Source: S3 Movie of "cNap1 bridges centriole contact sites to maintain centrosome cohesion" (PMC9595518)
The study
In interphase, two mature centrioles can stay together as one centrosome (centrosome cohesion). The author studies how this is maintained in cultured human cells, looking at cNap1, a protein of the proximal end of the centriole, and rootletin, a main component of the pericentriolar fibres called rootlets.

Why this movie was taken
It is part of the basic description of both proteins at endogenous levels in living cells. U2OS cells were genome-edited to carry rootletin-meGFP (marks rootlet fibres) and cNap1-mScarlet-I (marks proximal centrioles). No treatment is described. The colours are not stated for this movie; from the fluorescent tags, green should be rootletin and red cNap1. It is a single-panel, two-colour Airyscan time-lapse, each frame a sum projection of a z-stack, at 12 s intervals; 33 frames, so about 6.4 min if every time point is included. Cells were kept at 37°C. No clock or scale bar is visible in the frames checked.

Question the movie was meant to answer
How are the rootlet fibres and the proximal centrioles arranged relative to each other, and does that arrangement change over seconds to minutes?

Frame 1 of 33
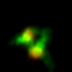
The two centrioles of this U2OS cell are held side by side as one centrosome, the usual interphase arrangement, each capped at its proximal end by cNap1. From other work, cNap1 docks rootletin at the proximal end, and rootletin assembles into filaments that bundle into rootlets. Fibres from the two centrioles are thought to entangle or bind and so resist the forces, largely from microtubules and motors, that would pull them apart; before mitosis, Nek2 kinase phosphorylates these linker proteins and cohesion is lost.

Here two separate cNap1 foci lie close together, and rootletin is densest against one side of each, as expected if the fibres are anchored there. One centriole sends a short, thick rootlet away from its partner. The other sends a longer, curved one past the gap between them, and a fainter fibre extends from near it in another direction. Weaker rootletin also spans the gap, so it probably includes linking fibres, though in a summed projection fibres crossing at different depths would look the same.

The pair therefore appears cohesive, with fibres both between the centrioles and reaching outward. The time-lapse will test whether centrioles and rootlets form a rigid assembly, or whether fibres bend, pivot and rearrange within seconds to minutes while the pair stays together.

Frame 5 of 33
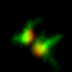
The centrosome behaves as a flexible assembly: its rootlets swing and straighten within about 48 s while the centrioles stay paired. The longer rootlet pivots by about 20° while the axis between the centrioles turns the other way, so it opens away from the partner centriole by roughly 30° and changes from a curved fibre to a nearly straight one. Its dense rootletin base shifts around the cNap1 focus in the same direction, so the proximal end probably turns with its fibre, although tilting in depth could contribute.

The partner keeps its short outward rootlet. It also bears a thin fibre that at first arches over to meet the end of the longer rootlet; within about 24 s the two come apart and the thin fibre stands free. This is existing rootletin being rearranged, not new assembly, in line with the very slow exchange of rootletin in other work (PMC5918241). Microtubule-based forces or cytoplasmic motion may drive these movements.

The cNap1 foci drift slightly apart, then closer, ending about a tenth nearer than at the start. Rootletin across the gap rearranges and falls to less than half its starting level at the end, yet the pair holds together, suggesting either that faint links remain or that cohesion does not require a constant, dense bridge.

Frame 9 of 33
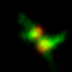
The centrosome keeps its two centrioles paired, but the link between them gives enough slack for their spacing to fluctuate. The cNap1 foci come slightly closer, move apart, then close in by about a fifth over the last 12 s, ending nearer than at the start. Both centrioles move in that last step: the one with the short rootlet travels further, but mostly sideways, so it turns the axis by about 13°, while the partner's movement toward it does most of the closing. A flexible tether that limits separation would allow this, though tilting in depth would also shorten the projected distance.

The short-rootlet centriole's thin fibre moves most: its hooked tip, which leaned toward the partner, flips to the other side within 12 s, and the fibre then leans further outward, at times splaying into strands. This suggests a pliable bundle anchored at its base, probably pushed by microtubules or cytoplasmic flow. The partner's thicker rootlet kinks and straightens but largely holds its direction, so the fibres move semi-independently.

Rootletin shifts further over the partner's cNap1 focus, probably as that proximal end tilts. Rootletin across the gap partly recovers, becomes very faint again as the foci move apart, then strengthens nearly threefold as the gap narrows, so the weakening was not a lasting loss of linkage.

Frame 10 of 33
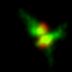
The centrosome moves as a loosely coupled pair: over these 12 s both centrioles shift the same way, but the one with the short rootlet travels further, turning the axis between them by roughly 10–20°. Part of the shared shift could be movement of the whole cell. The cNap1 foci remain separate and only slightly closer, while the dense rootletin at their bases comes clearly nearer together. On the partner, cNap1 is now exposed mainly on the side facing away from the gap, so its proximal end has probably turned or tilted.

Rootletin signal now joins the two bases more strongly. This fits slack linking fibres brought together, although overlap of the bases in projection could also add signal.

The rootlets respond separately. The thin fibre loses its hook and extends nearly straight, while the short rootlet beside it no longer stands apart, probably folded or swung alongside it. The partner's thick rootlet bends near its tip, and its faint third fibre pivots. Such rapid reshaping favours bending of existing fibres over new assembly.

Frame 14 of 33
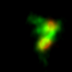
The two centrioles move apart while rootletin still spans the gap, as expected of a slack, extensible linkage. Their cNap1 foci separate a little, close again, then part sharply in the last 12 s, ending about half again as far apart as at the start. Tilting in depth could account for some of this change.

The pair also turns: the axis between the centrioles rotates by about 30° in 48 s, mainly because the centriole with the short rootlet travels round its partner. This carries it to the partner's thick rootlet, which itself pivots much less, mostly in the last 12 s. The rootlet now crosses the gap and runs beside the other cNap1 focus, its tip emerging beyond. It may be engaging that centriole's rootletin or merely overlapping it in projection; its persistence and any coupled movement will help decide. Rootletin also shifts around the partner's cNap1 focus, so that proximal end has probably rotated.

The thin fibre bends and draws in, and a second arm reappears beside it, probably the short rootlet, supporting the idea that it had folded alongside. Microtubule forces could drive all this, but microtubules are not labelled.

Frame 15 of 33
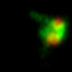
The centrosome moves as a coupled unit: within 12 s both centrioles make their largest step so far in nearly the same direction, the partner going about a third further, and their cNap1 foci close by roughly a sixth, undoing most of the separation of the previous 12 s. The tips of the faint outer fibres move less than the centrioles, so the shared shift is probably not just drift of the whole cell. A force on one centriole passed through the linkage could explain this, but so could forces acting on both.

The rootletin bridge, nearly straight when the centrioles were further apart, now bows outward to one side while still reaching both cNap1 foci. This looks like a flexible bundle going slack or buckling as its ends approach. Its persistence during joint movement favours real engagement with the second centriole over chance overlap, without proving it. Rootletin beside that centriole shifts toward the gap, leaving cNap1 exposed on the far side, so its proximal end has probably turned or tilted. Its thin fibre straightens, and the arm beside it moves closer to the partner.

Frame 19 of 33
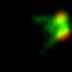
The centrosome stays paired even though its main rootlets briefly come apart, so cohesion does not depend on one fixed bridge. Both centrioles first shift back together, undoing part of their previous joint step. About 24 s in, the partner's thick rootlet swings off the other cNap1 focus and points past it, while that centriole's short arm stands out in the opposite direction. Rootletin between these antiparallel rootlets drops to about half, and the foci lie over a third further apart than at the start of the interval. Over the next 24 s the centrioles close most of that distance; dense rootletin fills the gap, then narrows to one bright side. My earlier reading of firm engagement by the thick rootlet is therefore weakened: its contact is reversible, or was partly overlap in projection. The weaker rootletin left in the gap may hold the pair meanwhile, though separation is too brief to prove a tether.

Overall the partner travels about one and a half times as far, turning the axis by about 25°. The thin fibres do not simply follow: their tips move somewhat less than their bases and partly in other directions, so the fibres pivot as well as trail. Flexible fibres in viscous cytoplasm, or tips caught on other structures, could both give this.

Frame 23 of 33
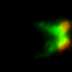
The pair stays linked while one centriole reorganises how its rootletin sits against its proximal end. Over about 36 s its dense rootletin moves from overlapping the cNap1 focus, on the gap-facing side, to a thick block beside it that continues into an outer fibre, leaving more cNap1 uncovered. The proximal end has probably turned or tilted, or its rootlet has swung out; new assembly is less likely at this speed. The other centriole's rootletin stays mostly gap-facing after a brief turn.

The bridge never visibly breaks. In the last 24 s it shifts from one flank of the gap to the flank bearing the outer fibres, suggesting that slack, bendable fibres are repositioned rather than replaced. cNap1 spacing changes little: it dips by under a tenth and ends where it began.

In the last 12 s both centrioles and the outer fibre tips move together by similar amounts. Unlike the earlier trailing tips, this could be whole-cell drift, so it is weak evidence for coupling. The other centriole's faint fibre shortens, lengthens and bends, consistent with tilting and flexing.

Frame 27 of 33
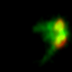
The linkage behaves as slack, bendable material: within 12 s the rootletin bridge changes from the flank of the gap bearing the outer fibres to the opposite one. It bulges outward there as the cNap1 foci close by roughly 10–15%; the bulge then flattens although the foci reopen only a little, ending about a tenth closer than at the start. This supports the earlier buckling interpretation, although turning in depth could contribute to both changes.

The thick rootletin block beside one centriole moves back over its cNap1 focus, so the earlier reorganisation was reversible, probably a turn of the proximal end and its fibre. That centriole's outer rootletin splays into weaker strands, leaving two broad arms; the second arm's origin is unclear. The other centriole's thin fibre swings roughly 30° away from its partner over the first 36 s, then straightens and extends in the final 12 s.

The pair moves out and back: both centrioles shift together along the axis between them for about 24 s, then largely return over the next 24 s, with a small net shift toward the side of the outer fibres. During the return the thin fibre's tip does not follow its base, which is what straightens it. That favours a local force on the pair, perhaps from microtubules, over whole-cell drift alone.

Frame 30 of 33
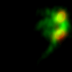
The centrosome is being moved as a linked pair, dragging its fibres behind: both centrioles shift over 36 s away from the side of the long thin fibre, the leading one about 1.4 times as far, while that fibre's far tip barely advances. The fibre stays anchored at its base and stretches out along the path, so its tip is probably held by viscous drag or contact with other structures. This again favours local force over whole-cell drift.

The spacing changes unevenly. The cNap1 foci part by about a third in the middle 12 s, when the leading centriole moves ahead, then close only partly as the partner catches up, ending about a sixth wider than at the start. At the widest point, the rootletin bridge thins near the leading centriole but stays dense at its partner; afterwards it spans the gap again on the same flank. A tether stretching and partly recoiling would fit, as would tilting in depth.

The leading centriole's outer rootletin gathers into one thick, bent bundle, then splays into three weaker arms within 12 s. The weak cNap1 signal in the gap is strongest when the foci are closest and falls as they part, so it is probably blur from the two foci rather than cNap1 in the linker.

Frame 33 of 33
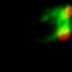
The centrosome ends the movie still cohesive, although its linkage and fibres are reshaped again. The cNap1 foci part by about a quarter in the first 12 s and stay apart, ending at the widest spacing of the movie, about a fifth above the start; one finally meets the image edge, so its last position is less certain. Rootletin still spans the wider gap, first as one curved bundle. In the last 12 s it forms two strands around a weaker centre. The bundle may have splayed, or an outer arm may have swung into the gap; projection cannot separate these.

In the same step, the long thin fibre swings roughly 25–30° toward the other centriole's outer fibres. Its tip now moves much further than its base, so any earlier anchoring was at most temporary. Rootletin also shifts off one cNap1 focus, probably as that proximal end turns, and gathers on the gap-facing side of the other. With the foci this far apart almost no cNap1 signal remains between them, so cNap1 stays confined to the two proximal ends.

Over about 6 min, rootletin stays based at the cNap1-marked ends while its fibres pivot, bend and splay within seconds. Cohesion here looks like a flexible, reconfigurable linkage, not a rigid rod.

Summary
In interphase, cNap1 at each centriole's proximal end docks rootletin, whose fibres are thought to entangle or bind and so hold the pair together (known from other work; PMC9597181). Here one centrosome stays paired for about 6.4 min while that linkage keeps changing shape. At 0 s, rootlets leave each cNap1 focus and moderate rootletin spans the gap. It falls to its weakest at 48 and 84 s (frames 5 and 8), yet the pair holds. By 108 s (frame 10) the centrioles are about a third closer and their bases are joined by dense rootletin, with the main fibres pointing apart. The axis between them then turns by about 30°, bringing the partner's thick rootlet across the gap by 156–168 s, where it bows as the pair shifts together. The main rootlets separate briefly around 192 s, as spacing widens, without a split. From about 204 s dense rootletin generally spans the gap, switching flanks near 264 s (frame 23) and back at 276 s. At 384 s (frame 33) it forms two strands and spacing is the widest of the movie, about a fifth above the start. Microtubules, motors or cytoplasmic flow probably drive these motions; none is labelled.

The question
The movie answers partly: clearly on basic layout and dynamics, less so on what physically joins the centrioles. Two cNap1 foci persist throughout, with dense rootletin against or over one side of each, and fibres extending both outward and across the gap (frames 1, 15, 27, 33). This base relationship lasts, but the side occupied changes, and fibres pivot, bend and splay within 12–48 s (frames 1–5, 9–10, 29–30, 32–33). Spacing fluctuates between about two thirds and one and a fifth of its starting value without a split. Summed projections cannot distinguish bound from overlapping fibres, or true approach from tilting, and this is one centrosome without a perturbation, so it cannot show that these fibres cause cohesion.

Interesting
1. Bridge density depends on more than spacing. Gap rootletin tends to be denser when the foci are closer, partly because the bases then overlap; but at the same spacing it is about twice as dense after frame 10 as before (compare frames 5–8 with 18–21), and the pair stays together in both states. The linkage may switch between loosely and densely bridged arrangements and limit separation in each. Moderate confidence; test with 3D distance tracking, and by pulling on centrioles with and without rootletin.

2. Fibre tips sometimes lag behind moving centrioles (frames 15, 27–30), but the long fibre's tip later swings freely (frame 33). Tips may feel drag or make transient contacts. Low to moderate confidence, since whole-cell drift is not measured; test by co-imaging microtubules, actin and a cell reference, with nocodazole or dynein inhibition.

3. cNap1 foci change outline, from round (one centriole, frame 1) to elongated (frame 27), while rootletin shifts around them. The proximal ends probably tilt, perhaps turned by their fibres; rootletin could instead slide on a stationary end. Low confidence; test with a distal centriole marker and fast 3D super-resolution.

